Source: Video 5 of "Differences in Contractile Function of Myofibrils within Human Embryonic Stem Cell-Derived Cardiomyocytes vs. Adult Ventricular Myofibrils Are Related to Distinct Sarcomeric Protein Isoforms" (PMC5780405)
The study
The authors compare force generation and sarcomeric proteins of myofibrils inside cardiomyocytes differentiated in vitro from human embryonic stem cells with those of myofibrils from adult human donor ventricles. Cells are grown for weeks on laminin-coated glass cover-slips, then chemically demembranated with Triton-X-100 for mechanics.

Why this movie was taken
It is a control for the way myofibril thickness is measured, which is needed to express force per cross-sectional area. According to the supplement, the view alternates between phase contrast (PhC), fluorescence (FL) and both overlapped. Fluorescence is taken to report immunostained α-actinin, which marks Z-disks. One field, single panel; a white scale bar is at lower left, its length not stated. No clock is printed and frame timing is not given. Unsure: the first and last frames are both phase contrast only, and Video 1 (an intact, spontaneously contracting cell in medium at 37°C) is also phase contrast; identification rests on the file name.

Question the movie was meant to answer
How do the structures visible in phase contrast compare, in position and thickness, with the fluorescently labelled myofibrils of the same cell?

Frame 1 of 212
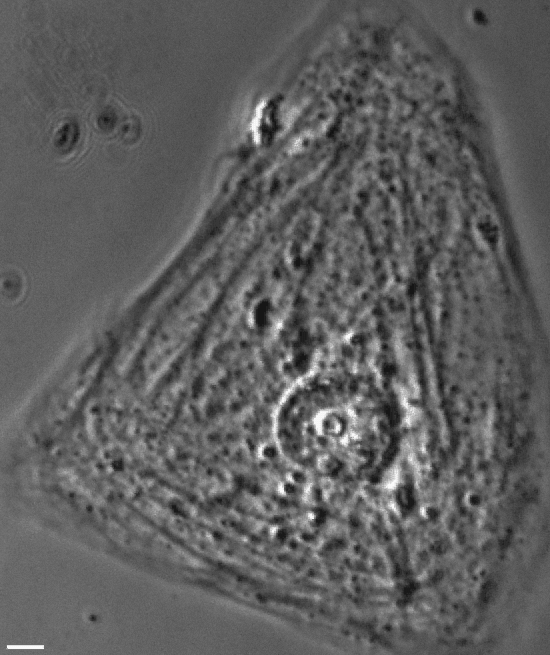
A single cardiomyocyte derived from human embryonic stem cells has spread on its laminin-coated glass into a broad triangle, and it carries its contractile machinery as bundles strung between its corners. Long phase-dense strands run beside two of its margins and past the nucleus, converging toward the corners, where adhesions to laminin probably anchor them and hold the cell taut. The rounded nucleus with its prominent nucleolus sits off-centre, and the granules crowding the cytoplasm are probably mitochondria, lysosomes and lipid droplets.

In a working myofibril, myosin pulls actin filaments toward the middle of each sarcomere, and α-actinin crosslinks those filaments at the Z-disks. Force adds up across filaments lying side by side, so myofibril thickness is needed to convert force into force per area. Phase contrast reports dense protein of any kind, so stress fibres or neighbouring myofibrils merged together could pass for one myofibril; α-actinin staining should show which strands have Z-disks.

The strands look continuous, with no clear cross-striation, so their sarcomeric identity is still unproven. If this is the stained control, the cell may be fixed, or only demembranated and kept relaxed: the study's Video 2 shows a demembranated, α-actinin-stained cell whose Z-disks still move. One frame cannot distinguish either from a living cell between beats.

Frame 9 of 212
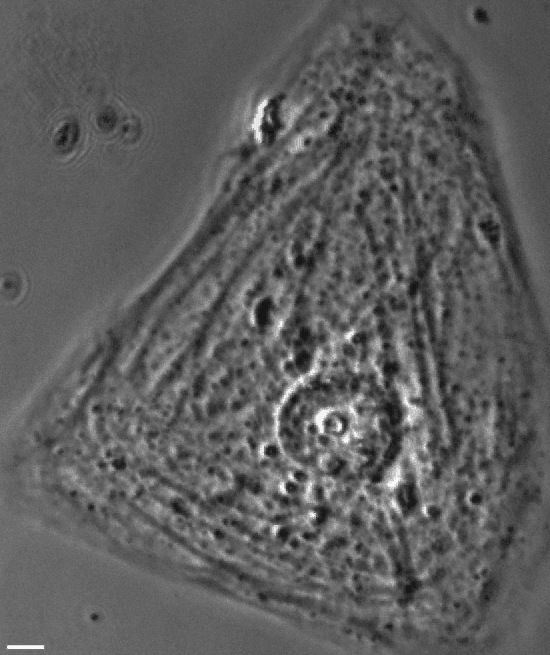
The cell holds still: its strands, nucleus and granules keep the same positions relative to one another. The whole cell steps sideways by about a fifth of a Z-disk-sized interval, but spots on the bare glass step with it, so this is not shortening. A beat would draw the strands and nearby granules inward between the anchored corners, and no such movement shows.

The granules beside the nucleus do not shuffle either. In living cells, organelles usually jitter and are carried along microtubules, so their stillness argues against an intact living cell. It fits a fixed cell, but also a demembranated cell in relaxing solution. The frames are separate exposures of the same field rather than one repeated still, so the stillness is real, although the frame interval is unknown and a short stretch could fall within a pause between beats. The strands still show no clear striation, so which of them contain Z-disks remains open until the α-actinin signal appears.

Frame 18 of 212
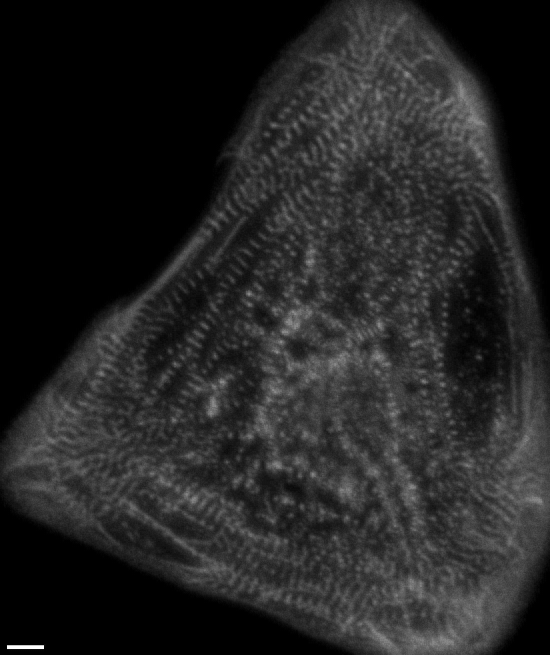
The cell itself has not changed: the view passes through the overlap to fluorescence alone, and α-actinin now shows that much of its contractile machinery is sarcomeric. Rows of short, regularly spaced Z-disks follow many of the phase-dense strands, including those inside the concave margin and the long one beside the nucleus, so these are myofibrils. Toward the corners, neighbouring Z-disks line up sideways into wavy bands, probably because adjacent myofibrils are in register.

The match is incomplete. Along part of the concave margin, and in a few lines elsewhere near the edges, α-actinin forms continuous cables without resolved striations. These are probably stress fibres or immature myofibrils, since α-actinin can crosslink actin there too. Smaller dots in the centre could be thin myofibrils or Z-bodies, and a region near the opposite margin has few Z-disks. A phase-dense strand alone therefore does not prove a myofibril, and fluorescence blur keeps the thickness comparison open.

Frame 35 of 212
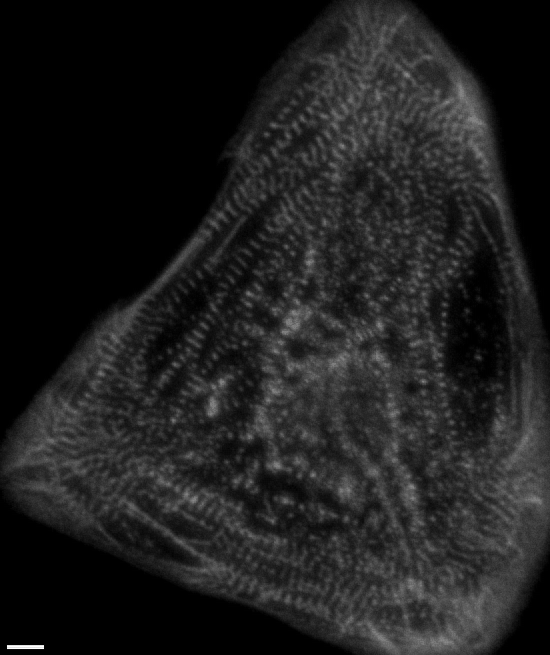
The α-actinin pattern does not change. Z-disks keep their spacing along each myofibril and their alignment with neighbours; the early haze is phase-contrast light dying away, and it begins to return at the end. A contraction would bring Z-disks closer together or drag some rows past others, and neither happens: relative movement within the cell stays below about a fiftieth of a Z-disk spacing. These are successive exposures, not one held image, so the sarcomeres are truly still, as in a fixed cell or a demembranated cell kept relaxed.

The steady view shows that one strand can change character along its length. At the concave margin, a row of distinct Z-disks runs into a continuous α-actinin cable. In human stem-cell-derived cardiomyocytes, muscle stress fibres near the cell edge give rise to sarcomeres (PMC6307863), so this may be a stage of assembly, but a separate stress fibre overlapping the myofibril would look similar.

For thickness, the useful measure is how far each Z-disk extends across its myofibril. That looks measurable on separate inner rows, but is ambiguous near the corners, where aligned neighbours merge into wider bands.

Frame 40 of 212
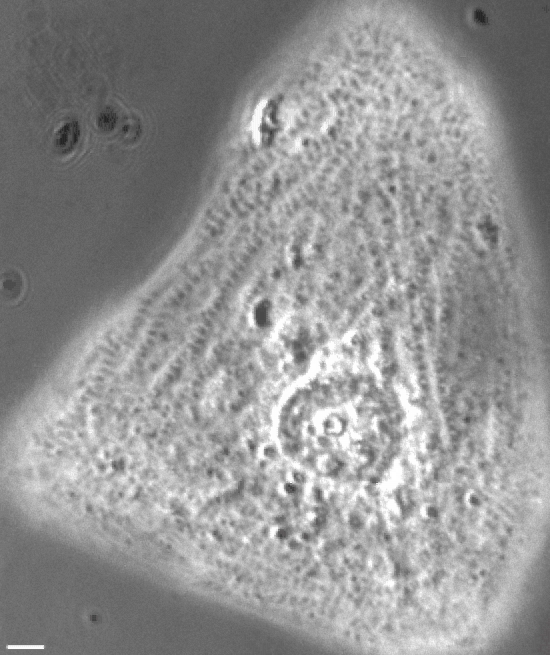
The cell's structure does not change as phase-contrast light is added back over α-actinin fluorescence, so its dense strands and Z-disks can now be seen together. Inside the concave margin, myofibrils appear as ladders of regularly spaced dark bars along the paths of the α-actinin rows. The dark bars lie between the Z-disks: α-actinin light brightens each Z-disk, and the dense strand stays dark in the gaps. They therefore show where the labelled myofibril runs, but they do not show that phase contrast resolves sarcomeres by itself.

The overlap also hides part of the machinery. Toward the lower margin, clear Z-disk rows and continuous α-actinin cables give way to a mostly granular texture, probably because bright label cancels dark protein there. α-Actinin rows that cross the nuclear outline, probably above or below the nucleus, are swamped by its strong phase contrast. Halos could also shift a myofibril's apparent edge, so the comparison looks most usable on well-separated myofibrils; equal widths remain unmeasured here.

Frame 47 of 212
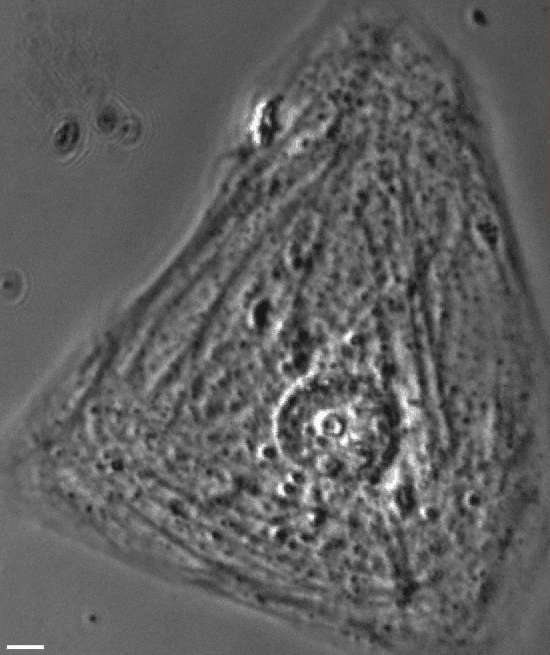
The cell does not move or contract; α-actinin fluorescence drops out of the view and its strands return as nearly continuous, phase-dense cables. The cell darkens while the bare glass stays almost the same, and the nucleus and granules keep their places, so this is not relaxation or refocusing. Strands visible again along the lower margin had been masked by the fluorescence.

The masking is informative. Z-disk light breaks up the dark strands along their own paths, and α-actinin signal fills in the cable at the concave margin, so the label and the dense protein coincide in position. The dark strands sit about a fifth of a Z-disk spacing to one side of the α-actinin rows, on the same side across the cell, which points to shading in the phase-contrast view rather than to two separate structures.

On separate strands, phase contrast also keeps a faint beading, slightly darker at the Z-disks, but it is too weak to see readily by eye. Thickness agrees only roughly by eye, and phase contrast alone still cannot reliably separate myofibrils from stress fibres.

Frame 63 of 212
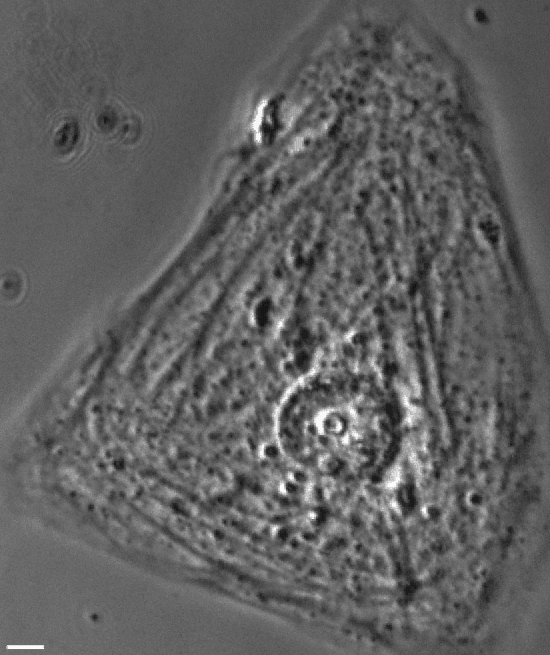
The cell does not contract or rearrange: its strands, nucleus and granules keep their relative positions, and a slight drift late in the interval carries spots on the glass with it. With α-actinin fluorescence absent, this is a longer look at the same dense protein. The stillness again fits a fixed or relaxed demembranated cell, but adds little, because frame timing is unknown.

The long myofibril path beside the nucleus shows why thickness is hard to read from phase contrast. Two dark lines run side by side there with a bright strip between them. They could be two neighbouring myofibrils separated by thinner cytoplasm, or a halo could be brightening the gap and sharpening their edges. Counting them as one bundle would enlarge the estimated cross-section and lower the calculated force per area. The width of the Z-disks on this path, when α-actinin is shown again, could help decide.

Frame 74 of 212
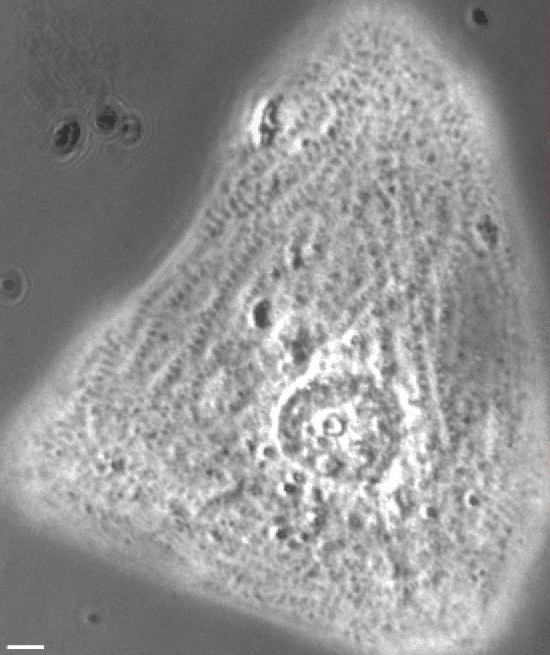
The cell stays still while α-actinin fluorescence is added back in one abrupt step, then holds steady; no sarcomere shortens and no strand moves. Just inside the concave margin, strands that were nearly continuous in phase contrast become ladders of regularly spaced bars, confined roughly to the same paths and widths. Part of the outermost dark cable fills in smoothly instead, which again fits a stress fibre or an immature myofibril there, while the stretch toward the dense body at the margin carries bars.

The cell also offers a useful comparison. The smooth area between the long nuclear-side myofibrils and the opposite margin has few strands in phase contrast and few Z-disks, so the two signals agree on where contractile bundles are sparse. It is not free of label: fluorescence brightens it about half as much as it does a Z-disk ladder, probably as unassembled α-actinin, out-of-focus light or background staining.

Beside the nucleus, the bright strip persists between beaded lines. That leans toward two neighbouring myofibrils, but the overlap still contains the phase-contrast halo, so fluorescence alone is the better test.

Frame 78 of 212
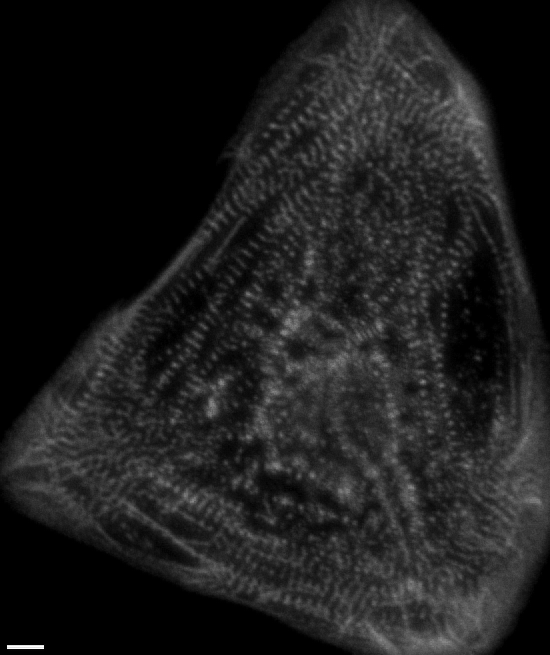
The cell's contractile machinery stays put as phase contrast fades out and leaves α-actinin alone, which allows the test set up beside the nucleus. Where phase contrast showed dark lines flanking a bright strip, Z-disks form two slender, roughly parallel rows with a dark gap between them. This favours two neighbouring myofibrils over one thick bundle, since α-actinin fluorescence has no phase halo; a halo may still have exaggerated the gap's brightness.

The myofibrils also seem to differ in thickness. Z-disks on the inner rows near the concave margin extend sideways as short bars, while those beside the nucleus are almost dots, probably marking thinner myofibrils, though blur limits how thin a Z-disk can appear.

Below the nucleus, α-actinin is sparse where dark granules cluster, so organelles probably occupy space between myofibrils there. Faint rows cross the nuclear outline, presumably above or below the nucleus, where its strong phase contrast hid them.

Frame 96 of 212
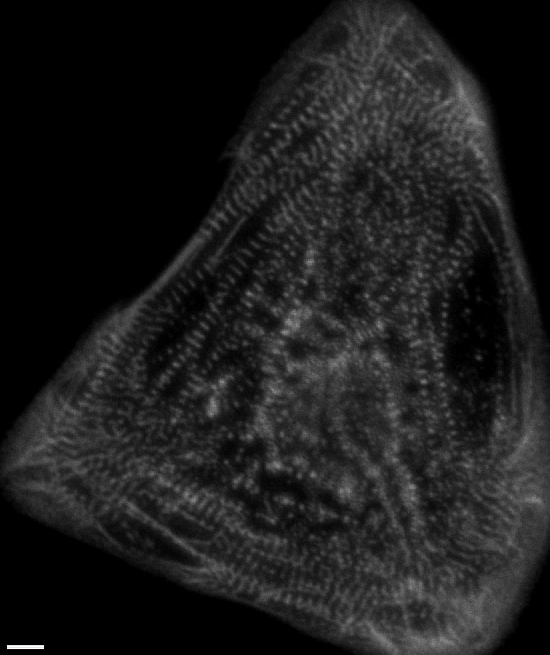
The cell's sarcomeres neither shorten nor rearrange: Z-disks keep their spacing and position along each row, and only a trace of phase-contrast light returns at the end. Each frame is a fresh exposure, so this is real stillness, again as in a fixed cell or a demembranated cell kept relaxed.

The steady α-actinin view shows how myofibrils fit around the nucleus. Z-disk rows follow its sides and upper border, and two rows continue past it toward the nearest corner, while the fainter, hazier signal over the nucleus probably comes from thin or out-of-focus myofibrils. The nucleus thus seems to divert much of the contractile network around it.

Rows also run in several directions toward the different corners. Force along any one axis would therefore depend on how many myofibrils cross that section and at what angle, as well as on their thickness. Scattered dots near the opposite margin do not form clear rows; they could be Z-bodies or nonspecific staining, so I would not count them as myofibrils.

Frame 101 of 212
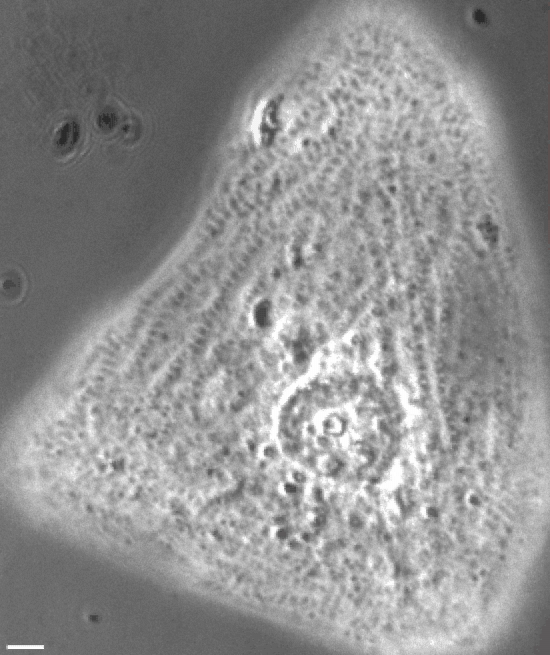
The cell's sarcomeres and organelles stay where they were as phase contrast fades in over α-actinin within a few frames and then holds steady. No strand shortens or slides, so this is a change of view, not activity.

The overlap now supports the earlier guess that organelles occupy space between myofibrils. The large dense body above the nucleus, the dark patch beside it and most of the granule cluster below the nucleus sit in pockets where α-actinin alone showed few Z-disks. They are probably lipid droplets, lysosomes or vacuoles that myofibrils pass around, although dense bodies could also scatter some fluorescence. For thickness, such pockets should not be counted as contractile cross-section.

Not every gap holds an organelle, however: the area near the opposite margin is smooth and poor in both signals. Around the nucleus, phase contrast again swamps the faint Z-disk rows crossing it, so myofibrils there cannot be measured reliably from the overlap.

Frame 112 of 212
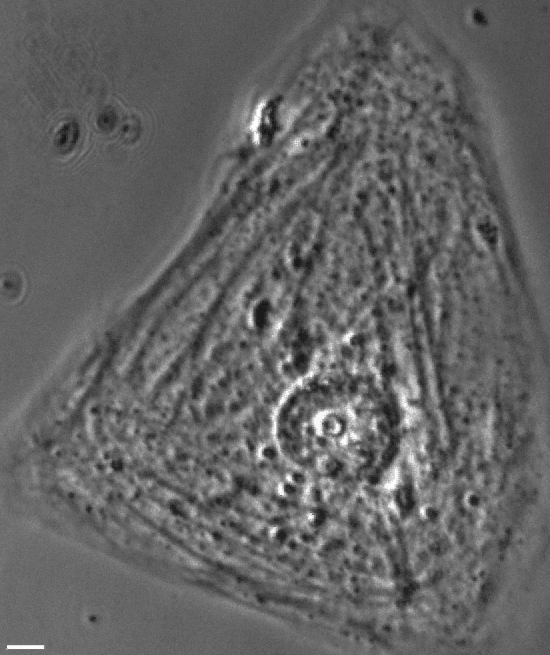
The cardiomyocyte neither contracts nor remodels: the overlap holds steady, then α-actinin fluorescence drops out within about two frames and the same strands, nucleus and granules remain in place. Z-disk ladders inside the concave margin give way to dark myofibrils on the same paths. This is a new exposure of the same field, so it shows the match is reproducible, but it is not a second cell.

The concave margin adds a caution about thickness. Near the dense body at the margin, a thin rim of cytoplasm or membrane now shows outside the dark cable, so the cell's edge is not the cable's edge. In the overlap, α-actinin light hid that boundary, probably through out-of-focus signal or unassembled α-actinin, and would make the cable look too wide.

Just above the nucleus, the oblique bright line of the overlap remains in phase contrast after the label is gone, so it is mainly halo or thin cytoplasm rather than an α-actinin path. Bright lines in the overlap cannot be read as labelled bundles without checking each signal alone, especially among granules and the nuclear halo.

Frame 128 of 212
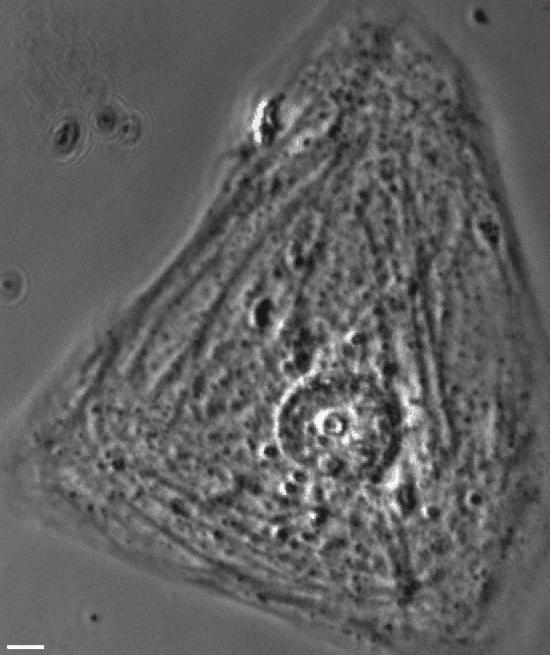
The cell does not contract or rearrange. Its strands, nucleus and granules keep their arrangement in phase contrast alone, with only a slight jitter shared by spots on the glass. No beat draws the strands inward and no granule changes neighbours, which still fits a fixed or relaxed demembranated cell but adds little without frame timing.

The paired strands beside the nucleus show another limit of phase contrast, this time along their length. They stay distinct past most of the nucleus, then fade into granular cytoplasm near its lower end, while a separate pair of dark lines runs from below the nucleus toward the lower margin. The myofibrils may end there, thin out, or rise or dip out of focus, since a cell is usually thickest around its nucleus. The next α-actinin view could help: Z-disks continuing beyond the fade would mean that phase contrast loses the myofibril before it ends. Thickness is therefore best read where both edges of a strand stay clear.

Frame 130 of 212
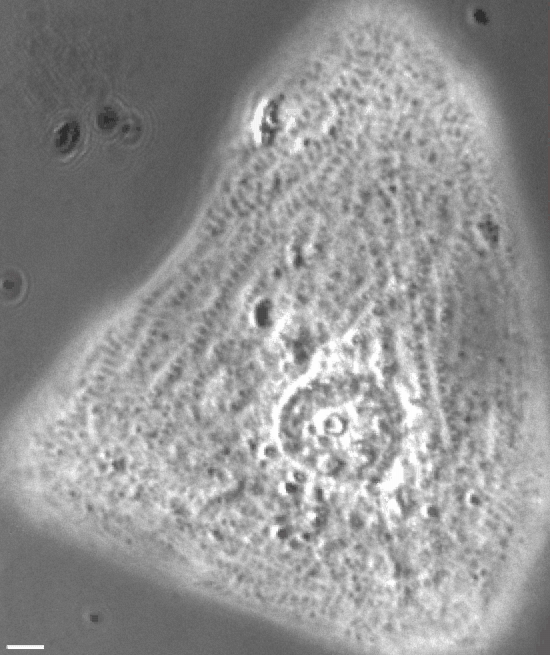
The cell's sarcomeres do not shorten or move; α-actinin fluorescence is added over phase contrast within two frames, while nucleus, granules and strands keep their places. The dense cable along the concave margin again looks mixed. Toward the dense body at the margin it breaks into a ladder of spaced bars, whereas farther along it fills in smoothly. This supports one path changing from sarcomeric to stress-fibre-like, although two overlapping bundles could still look this way.

Just above the nucleus, the oblique bright line stands out again, but the preceding phase view already shows a bright line there, so it is mainly halo or thin cytoplasm brightened by diffuse fluorescence. Nothing in the overlap makes it a stress fibre or myofibril.

Where the paired strands fade near the nucleus's lower end, no clear Z-disk row continues them. That is inconclusive, because granules and phase contrast still crowd the overlap; α-actinin alone would be the fairer test.

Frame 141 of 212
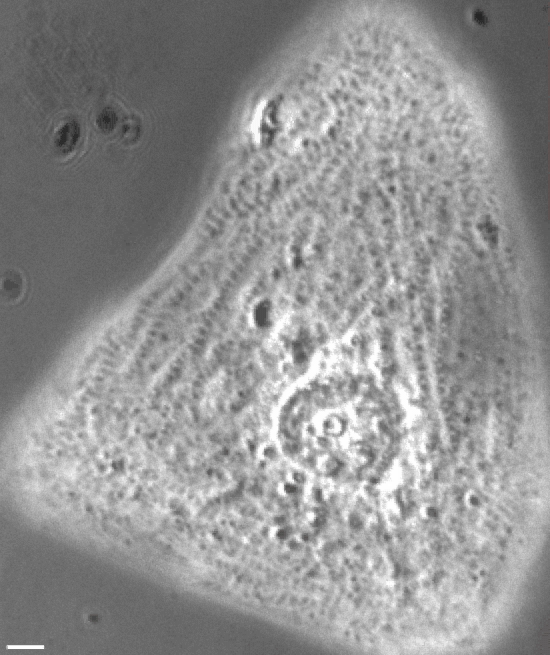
The cardiomyocyte neither contracts nor rearranges: in the steady overlap, its Z-disk ladders, nucleus and granules keep their relative positions, and the slight jitter is shared by spots on the glass. The unchanged spacing along the ladders inside the concave margin means there is no measurable sarcomere shortening, as expected of a fixed cell or a demembranated cell kept relaxed.

The cell also contains dense, elongated structures that are probably not contractile. A short, curved dark line beside the granule cluster below the nucleus stays smooth and dark under the added α-actinin signal, with no ladder along it, unlike the myofibrils. It could be an elongated mitochondrion, a membrane fold or a filament bundle poor in α-actinin, and the overlap cannot tell these apart. Its bend and short length also suit a myofibril poorly, since strands under tension tend to run straight between anchors. Such a line should not be counted in contractile cross-section on phase density alone.

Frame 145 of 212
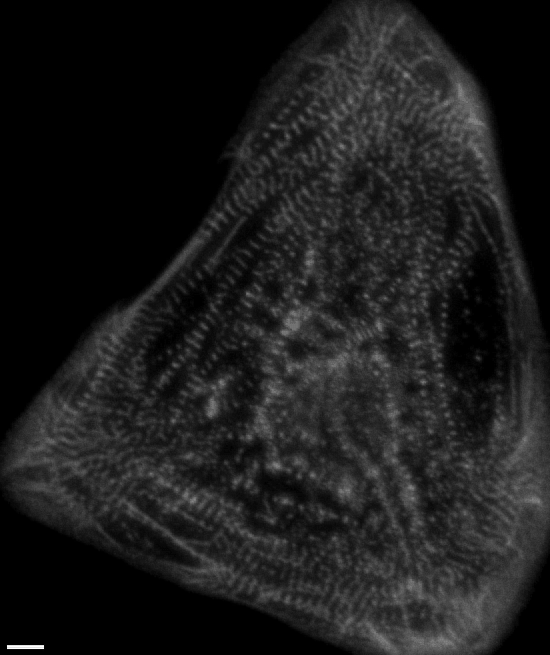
The cell's sarcomeres do not move; phase contrast drops away over about two frames, leaving α-actinin alone for the pending tests. Just above the nucleus, beside the oblique bright line of the overlap, α-actinin forms its own short ladder of closely spaced bars, while the line itself has no α-actinin counterpart. The bars lie only a little over half as far apart as Z-disks on the long myofibrils. That could mean very short sarcomeres, an assembling myofibril, or two overlapping ladders out of register; tilt alone would need a climb of roughly 55°, which seems steep for a flat, spread cell.

Beside the nucleus's lower end, the outer paired row gives way to scattered dots roughly where its phase-dense strand faded. The myofibril therefore probably ends, thins or leaves focus there, rather than simply being lost by phase contrast. Separate Z-disk rows continue below the nucleus toward the lower margin.

No α-actinin row follows the short curved dark line near the granules; a ladder of Z-disks meets one end but runs in another direction. This supports leaving that line out of contractile cross-section.

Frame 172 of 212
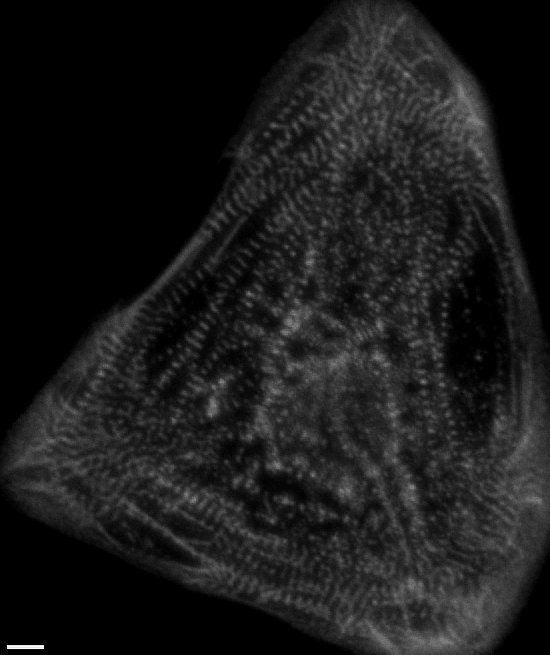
The cardiomyocyte's sarcomeres show no activity: α-actinin alone stays in view, and Z-disks keep their spacing, lateral extent and position to within about a fiftieth of a Z-disk spacing. Because these are successive exposures, this is the longest direct test of stillness in the α-actinin signal. It rules out shortening of even one percent in the frames shown, but cannot tell a fixed cell from a demembranated one kept relaxed.

The long view does show myofibrils of unequal apparent thickness within one cell. In the ladder just inside the lower margin, Z-disks extend sideways as distinct bars, whereas many around the nucleus are little more than dots. The bars could mark thicker myofibrils, or several thin ones held in register, as desmin anchored by plectin does for neighbouring Z-disks in skeletal muscle (PMC10177080). Either way, a thickness taken from one strand would not represent the whole cell, and blur probably makes the dot-like Z-disks look wider than they are.

